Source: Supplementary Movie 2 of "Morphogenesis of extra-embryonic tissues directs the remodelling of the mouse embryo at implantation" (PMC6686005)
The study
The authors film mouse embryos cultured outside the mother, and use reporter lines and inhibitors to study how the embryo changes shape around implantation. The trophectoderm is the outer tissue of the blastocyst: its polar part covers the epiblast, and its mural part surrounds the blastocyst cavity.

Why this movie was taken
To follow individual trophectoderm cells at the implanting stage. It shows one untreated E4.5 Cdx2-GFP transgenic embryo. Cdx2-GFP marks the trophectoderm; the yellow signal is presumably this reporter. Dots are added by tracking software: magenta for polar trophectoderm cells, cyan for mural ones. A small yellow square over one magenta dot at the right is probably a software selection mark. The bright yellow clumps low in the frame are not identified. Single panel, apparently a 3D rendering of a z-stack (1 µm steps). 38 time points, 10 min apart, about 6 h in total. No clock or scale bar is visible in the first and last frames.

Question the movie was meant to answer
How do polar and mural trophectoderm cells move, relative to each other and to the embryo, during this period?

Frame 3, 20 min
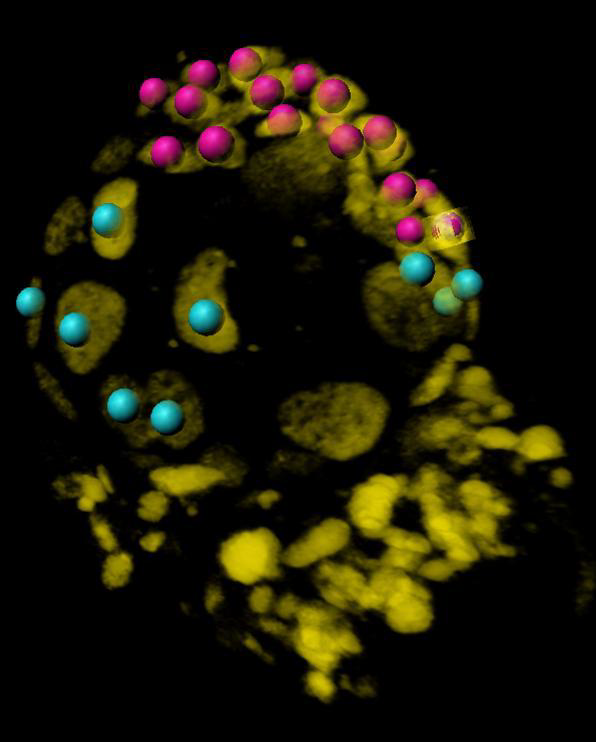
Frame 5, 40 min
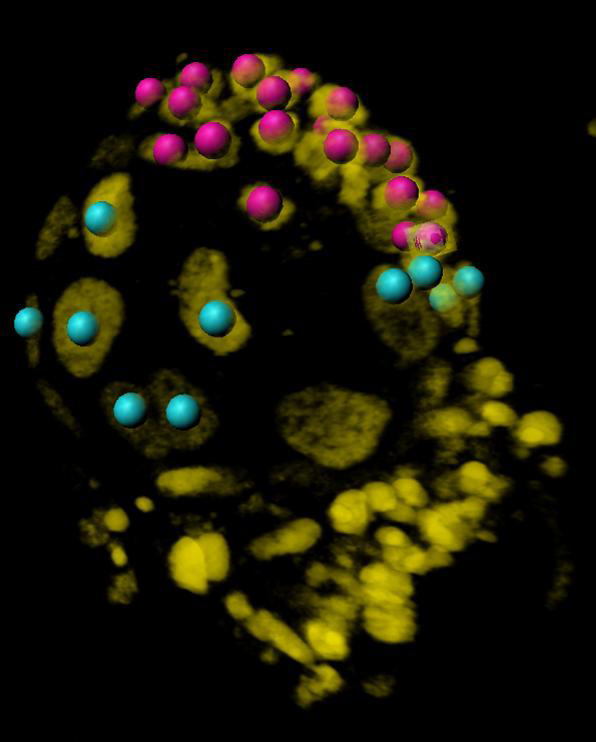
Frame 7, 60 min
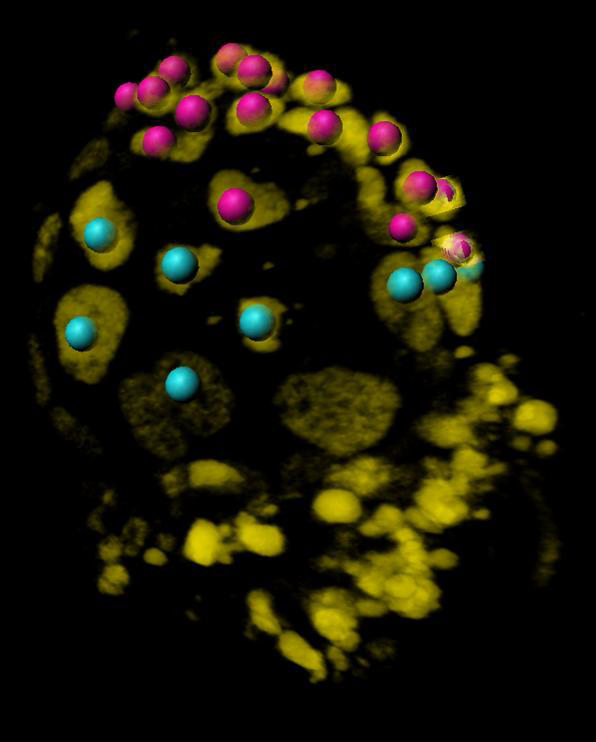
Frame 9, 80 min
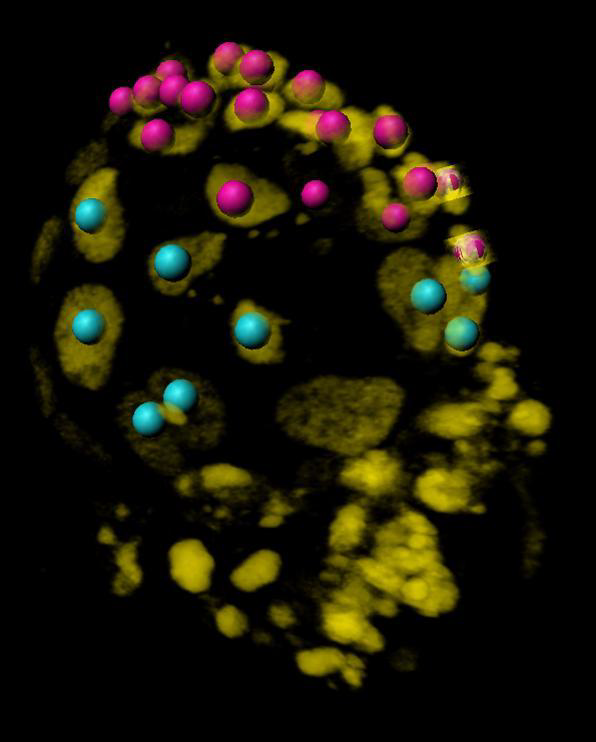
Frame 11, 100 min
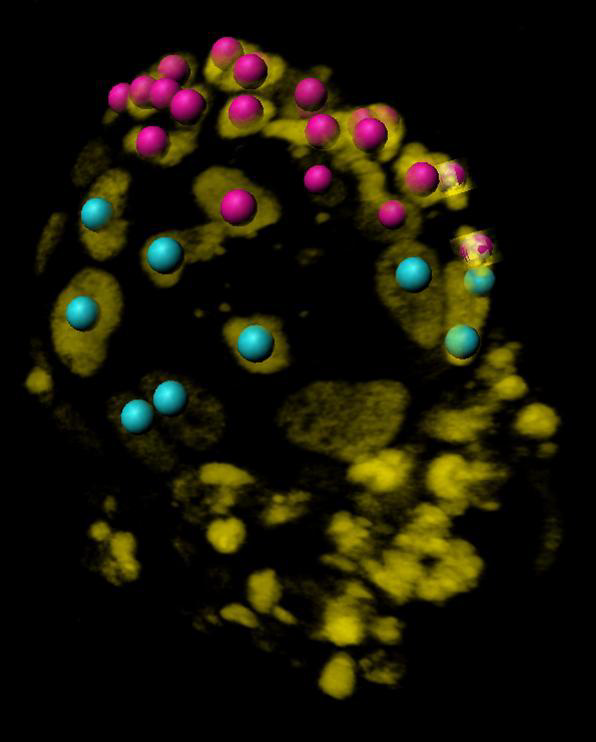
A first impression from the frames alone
A division may place one polar daughter outside the polar cap, where it stays for over five hours. Frames: a bright nucleus touching the cap at 10 min becomes a haze at 20-30 min. At 40 min a nucleus tracked as polar lies well separated from the cap, and a bright candidate sister lies in it. The separate nucleus never visibly rejoins the cap, and it lies among mural nuclei in projection. Knowledge: epiblast FGF is thought to maintain polar identity, so a cell placed beyond its range could become mural. Inference: oriented division, rather than crawling or tissue flow, may be how single cells cross the polar-mural border. This is the only tracked cell that challenges the 'no exchange' reading. Rival: it may sit on the near face of the cap, so the gap could be a projection effect.

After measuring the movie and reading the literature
One daughter cell lands apart from polar cap
In one implanting mouse embryo, a bright cell at the edge of the polar trophectoderm appears to divide so that one daughter lies about 20 µm from the crowded polar nuclei for five and a half hours and loses marker brightness, but without a marker of the tissue border nobody can tell from this film whether it has left the polar tissue.

The test this claim needs most, whether the cell lies over the epiblast or beyond it, cannot be run: the movie labels neither epiblast nor membranes. Everything below concerns one division and one daughter in one embryo.

What is seen is solid. A bright nucleus at the lower edge of the polar cap becomes a haze at 20-30 min. At 40 min two compact bodies stand where it was, about 14 µm apart, one against the cap and one clear of it. The clear one carries a polar dot in 34 of 34 later frames and never rejoins; its nearest polar dot stays 16-23 µm away. Projection cannot create such a gap. Sphere size, a rough depth cue, places it nearer the viewer than the cap: median 16.4 px against 14.3, with no usable cap sphere as large. It lies on the near face, where the mural cells facing the viewer also lie.

What speaks against a crossing must be stated equally. The gap is only about one cell diameter by the look of border cells in Movie 4. After opening, it narrows from 106 to 82 px. The authors call the cell polar. The mother was not dotted in the first two frames, and the sister is a candidate.

Brightness is suggestive. From frames 21-24 to 35-38 the cell keeps 0.62 of its Cdx2-GFP, the lowest of 10 long tracks; seven polar tracks keep 0.70-1.32 and two mural ones 0.71 and 0.80. The margin is small, the values come from a display rendering, and most tracks dim.

So a cap-edge division probably set one daughter apart (0.75), while a true move into mural territory is less likely (0.3). Crawling is not seen, though tissue flow during the first 20 min cannot be separated from placement. That oriented division is how cells cross in general is not supported. Loss of FGF is untested, and an isolated cell outside the cap in Movie 3 keeps near-cap brightness for hours, against a simple rule. That cell also shows this is not the only oddity. The event was not found in 0 of 3 other movies, surveyed by sampled frames.

The paper prints the cell in Fig. 1i without comment. It already reports the end of flow, in-plane divisions and the Cdx2 gradient. Sisters that part at mitosis and differ later in position are known in gut organoids, and mural loss of CDX2 is known. What is left is one uncommented example, worth checking in the original z-stack.

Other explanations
1. Still polar, in a stretched edge row over the epiblast margin. FOR: authors label it magenta throughout; the gap is only about one cell diameter, since border cells in Movie 4 look roughly 15-20 µm wide by eye against the bar; it drifts back towards the cap. AGAINST: lowest GFP ratio of 10 tracks. Likelihood 0.45, at least as likely as a true crossing.
2. Mural or border cell from the start. FOR: mother undotted at frames 1-2; a mural daughter was about as bright as the outlier early (90 vs 93). AGAINST: mother brighter than the mural nuclei measured, though nuclei near mitosis may be brighter. Likelihood 0.2.
3. Gap made by projection. AGAINST: projection shortens distances, it does not make them, and sphere size puts the cell nearer the viewer than the cap. Likelihood 0.05.
4. No division or a tracking switch. AGAINST: haze and two new bodies; nucleus visible under the dot. Likelihood 0.05. (Remainder: cannot tell.)
5. On the dimming only: bleaching, scatter or growth. FOR: 6 of the other 9 tracks also dim, and this whole-movie fall cannot be separated from biology. AGAINST: outlier is lowest of 10, but by a small margin (0.62 vs 0.70).
6. On the cause only: loss of FGF range. Untested. AGAINST a simple rule: the Movie 3 isolated bright cell stays near cap brightness (166 vs 159 at frame 1; 156 vs 131 at frame 40).

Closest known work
Nearest opened: PMC6686005, the source: same cell in Fig. 1i, flow stop, in-plane divisions, Cdx2 gradient; it does not describe this daughter. Left as new: only the description of one daughter lying apart, with its brightness over time.
PMC5702049 (opened): gut organoids, about 30% of sisters separate at mitosis (12.9 vs 6.0 µm), with later positions diverging and a proposed role in niche exit. Same kind of event, different tissue, many cells counted.
PMC8967280 (opened): CDX2 falls in mural but not polar trophectoderm from E4.0, attributed to YAP-TEAD and uterine factors rather than an FGF switch; populations, no tracking in passages read.
PMC9425295 (opened): Cdx2 fall needed for mural differentiation; no crossing in passages read.
PMC7816124 (opened): polar trophectoderm mechanics; no such event in passages read.
PMC6892278 (not opened, abstract in search): division orientation before implantation.
Classic polar-to-mural tracing papers were searched for and not found in the open library; not tested.

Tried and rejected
First depth measure used unequal colour thresholds; the second included merged spheres and some cap values overlapped the outlier; replaced by a check. First brightness comparison had no tracked controls and exaggerated the contrast; replaced by a check. My earlier statement that the fall matches mural cells was too neat: the outlier falls slightly more than either mural track. Automatic sister tracking began on a neighbouring dot (337,142), so sister brightness is not used. Automatic nuclear areas merged neighbours. Checks ended in script errors after printing the values used.

